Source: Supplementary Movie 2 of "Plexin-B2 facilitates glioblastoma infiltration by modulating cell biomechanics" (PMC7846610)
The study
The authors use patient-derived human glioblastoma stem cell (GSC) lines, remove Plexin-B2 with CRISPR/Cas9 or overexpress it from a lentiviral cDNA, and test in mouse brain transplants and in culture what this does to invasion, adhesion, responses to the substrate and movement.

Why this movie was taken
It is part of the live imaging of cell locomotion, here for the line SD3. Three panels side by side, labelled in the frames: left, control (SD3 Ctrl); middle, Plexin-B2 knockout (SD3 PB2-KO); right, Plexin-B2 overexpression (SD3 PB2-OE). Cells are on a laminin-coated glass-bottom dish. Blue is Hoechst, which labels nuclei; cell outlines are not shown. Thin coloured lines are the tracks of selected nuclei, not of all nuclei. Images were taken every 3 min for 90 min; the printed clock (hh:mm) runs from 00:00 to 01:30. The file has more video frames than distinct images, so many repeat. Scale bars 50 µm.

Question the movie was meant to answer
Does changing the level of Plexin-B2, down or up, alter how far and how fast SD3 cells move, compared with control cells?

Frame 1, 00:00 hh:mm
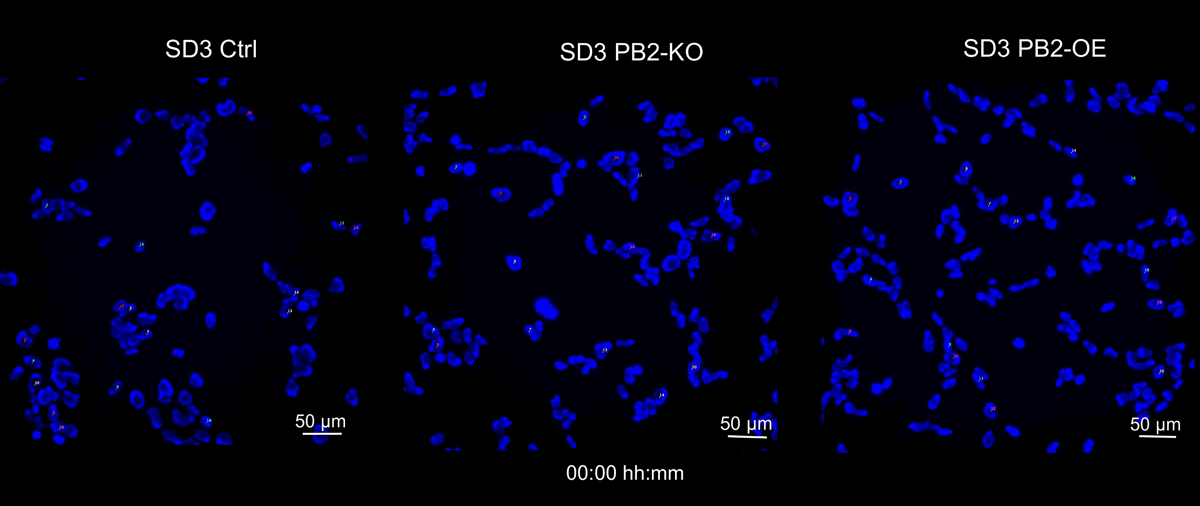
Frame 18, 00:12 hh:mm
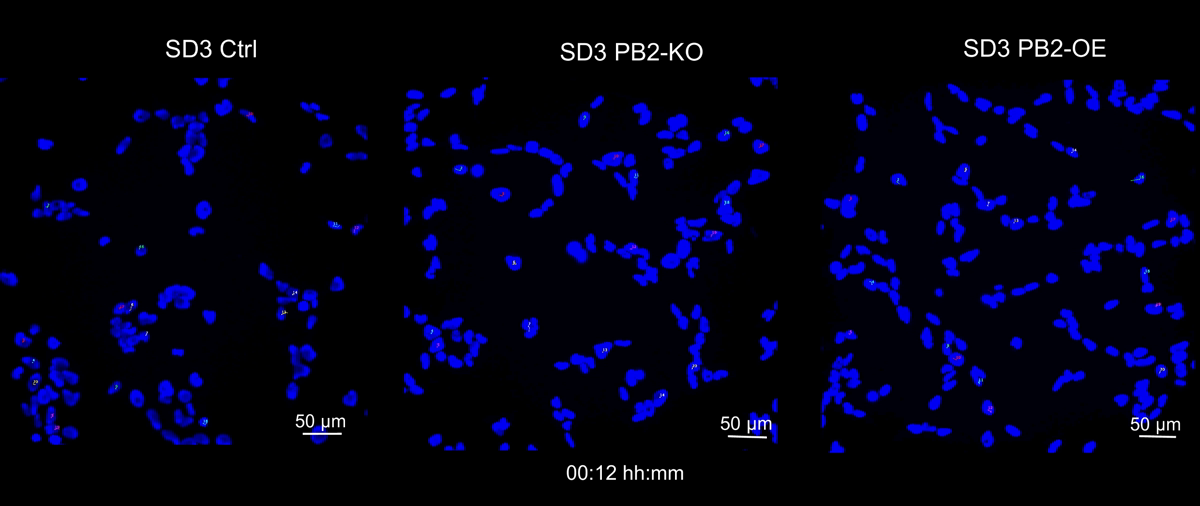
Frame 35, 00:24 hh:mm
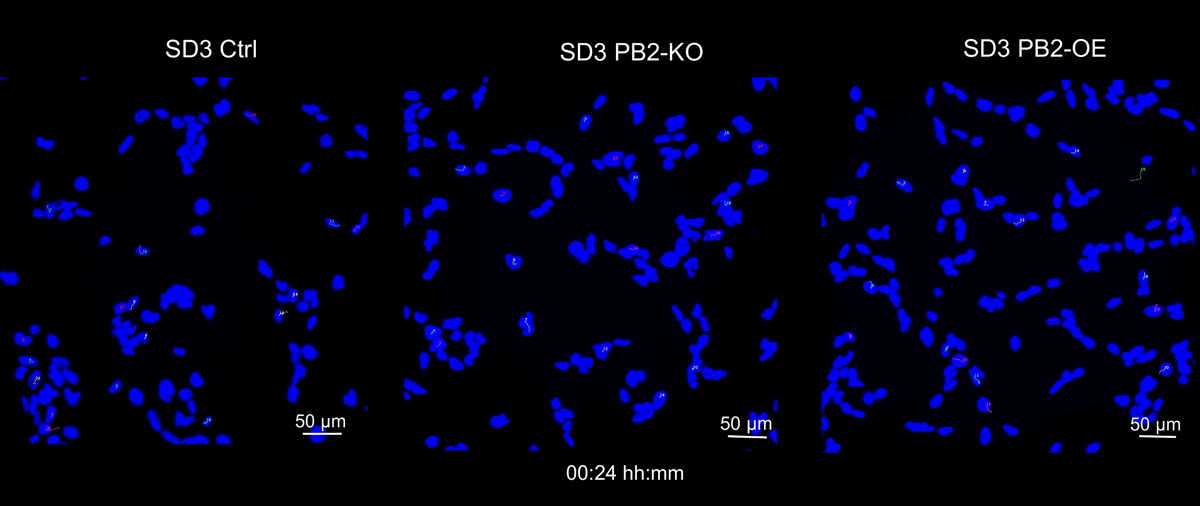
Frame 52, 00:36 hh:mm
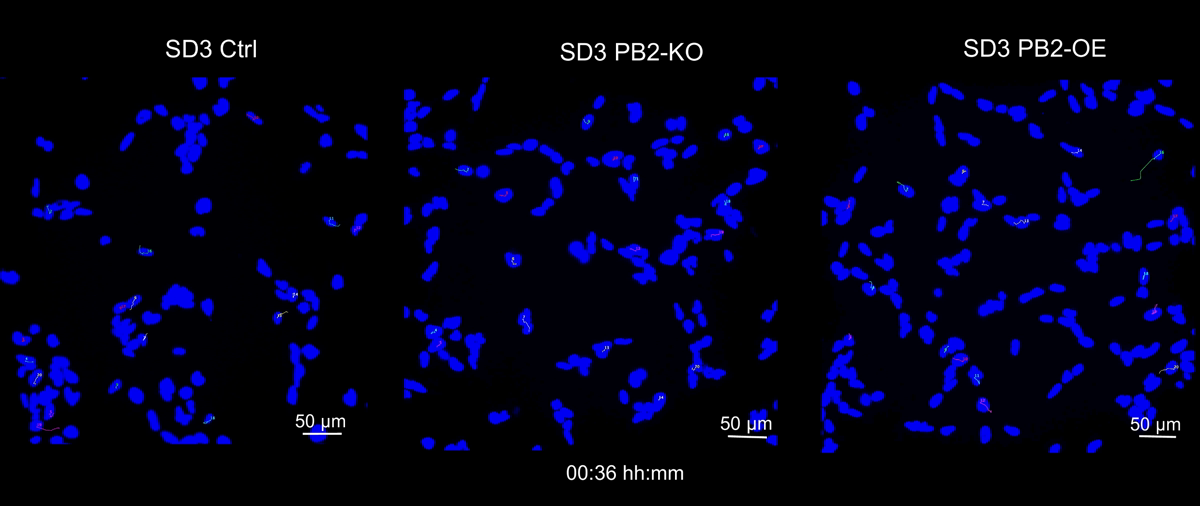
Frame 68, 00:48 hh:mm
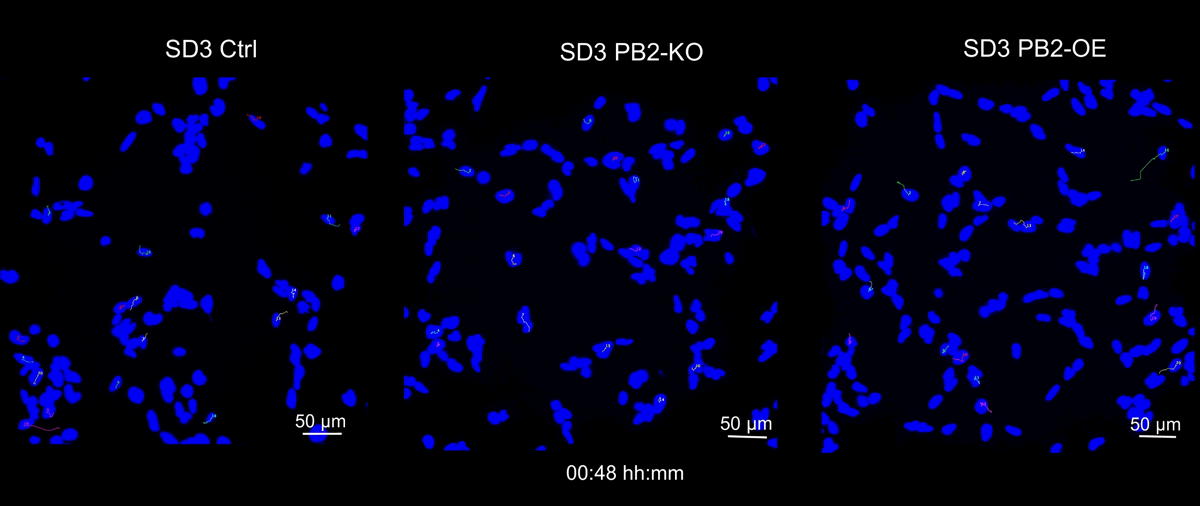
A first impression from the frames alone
The knockout motility deficit depends on which cells are chosen. Seen in the notes' measurements: selected tracks place knockout lowest, whereas unselected separable nuclei place it no lower than control. The furthest untracked knockout nucleus, about 50 µm, exceeds the longest knockout track, about 33 µm. Inference: a motile minority may be missed, or nuclei in control clumps escape the unselected count, so either ranking could be biased.

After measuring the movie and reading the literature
Knockout slowdown appears only in hand-picked nuclei
In the two fields per genotype that could be tested (one per cell line), the nuclei chosen for drawing show Plexin-B2-knockout tumour cells moving less than controls, but the undrawn nuclei that could be followed do not show that slowdown, and in one line they show the opposite.

Two tests that would decide the published claim, complete blinded tracking of all raw fields and Plexin-B2 re-expression, cannot be run on these files. What follows concerns one field per genotype in each of two lines.

The SD3 movie is meant to show that cells move less without Plexin-B2. Its drawn tracks agree: 17 legible tracks per panel give mean net displacements of 23.1 µm in control, 11.6 in knockout and 29.7 in overexpressing cells.

The undrawn nuclei that could be followed do not agree: medians 6.3 µm in 35 control, 9.8 in 43 knockout and 14.0 in 38 overexpressing nuclei. This tracking is imperfect. It completes 46 of 79 control and 54 of 118 knockout nuclei, and lost drawn nuclei were faster than kept ones in control but slower in knockout, which favours the knockout. So I used measures that lean less on long tracks. Nuclear area vacated in 30 min is 0.245 and 0.270; 15-minute steps do not differ (p=0.24). Against this, control has more nuclei beyond 25 µm (0.15 versus 0.09) and a marginally higher whole-movie flow speed (0.75 versus 0.72). The safe SD3 statement is 'no clear deficit', not 'knockout is faster' (all tracked nuclei p=0.18).

The far-travelling undrawn knockout nucleus is real, 51 µm by eye, but it is one nucleus. The mismatch arises mainly in control, where drawn cells outrun their neighbours by 13.8 µm; in knockout they do not (interaction p=0.0024).

In SD2 the contrast is larger: drawn means 26.0 (control) and 14.5 µm (knockout), undrawn medians 9.4 (n=59) and 19.3 (n=64). All completed drawn tracks there ended on their labels, but only 8 of 17 control against 15 of 17 knockout were completed. Drift correction leaves 8.4 versus 18.7 µm. Smaller knockout nuclei raise the vacated area, yet per perimeter it still exceeds control.

Thus drawn nuclei outran undrawn ones in 2 of 2 control and 0 of 2 knockout panels. That is seen. Why those nuclei were picked is untested; drawn knockout nuclei were larger, but size barely predicts movement.

The paper plots only tracked nuclei, states no picking rule in the passages read, and was not blinded. Its pooled SD3 plot includes knockout points near 40 and 49 µm. Supplementary Figs 4c and 6e were read as legends only.

Subset choice is known to distort migration rates (PMC2858025). What is new is a genotype-dependent case. It weakens these movies as evidence for a deficit; it does not refute the pooled result.

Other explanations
1. Automatic tracking loses fast or clumped control nuclei (first reader's second worry). For: lost drawn SD3 control nuclei include the 70 µm one and are faster than kept ones, while lost KO ones are slower; only 8 of 17 drawn SD2 control nuclei survive against 15 of 17 KO. Against: area vacated needs no linking and ranks KO no lower; 15-min steps keep 87%/85% (SD3) and 90%/94% (SD2) of nuclei and agree; the sensitivity bound above. About 25% as the main cause in SD3, under 10% in SD2.
2. A missed motile KO minority. For: one 51 µm SD3 nucleus. Against: a smaller share of KO than control nuclei exceeds 25 µm in SD3 (0.09 vs 0.15); the mismatch comes mainly from slow undrawn control cells. About 10% in SD3. In SD2, 28% of KO vs 4% of control exceed 25 µm.
3. Nuclear size inflates vacated area in SD2 KO (nuclei 131 vs 173 µm2). Per unit perimeter KO still exceeds control, 1.52 vs 1.14. Partial contributor only.
4. Stage drift: about 5 µm in all SD2 panels; corrected medians 8.4 vs 18.7 µm. Rejected.
5. Field or density rather than genotype sets the undrawn ranking: not excludable with one field each, about 50% for the SD2 excess; does not explain drawn-versus-undrawn differences within a field.
6. Mislabelled or differently timed panels: no evidence, under 5%.

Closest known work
Nearest, opened: PMC2858025. People choosing 20 'representative' pancreatic cancer cells per movie tended to overestimate the population rate and agreed poorly. Same: subset choice shifts the measured rate, as in our two control panels. Different: those choosers were blind to treatment; here the shift differs between genotypes. What is left as new: a specific instance in which the displayed KO ranking vanishes (SD3) or reverses (SD2), in one field each.
PMC7846610 (source, opened): reports the KO deficit from selected nuclei.
PMC4466685 (opened): Plexin-B2 knockdown blunts Sema4C-stimulated scratch closure in LN229/U87MG; population assay with ligand.
PMC3179467 (not opened, abstract opening only): title reports that Plexin-B2 negatively regulates macrophage motility; a lead for the opposite sign.

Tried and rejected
Stage drift; the jumping bright KO object as the source of the 50 µm value (a different, real nucleus was found); a hidden blue track on that nucleus; nuclear brightness as the selection factor (no panel below p=0.1). First linking run alone (poor in clumps), so flow, 15-min steps and area vacated were added. Optical flow underestimates distance by roughly 35-45% and was used for ranking only. The random-draw test (0 of 20,000 draws reach the drawn gap) is given little weight, because it compares hand-read lengths with a tracker that loses fast control nuclei. CellMask movies cannot test nuclear tracks.

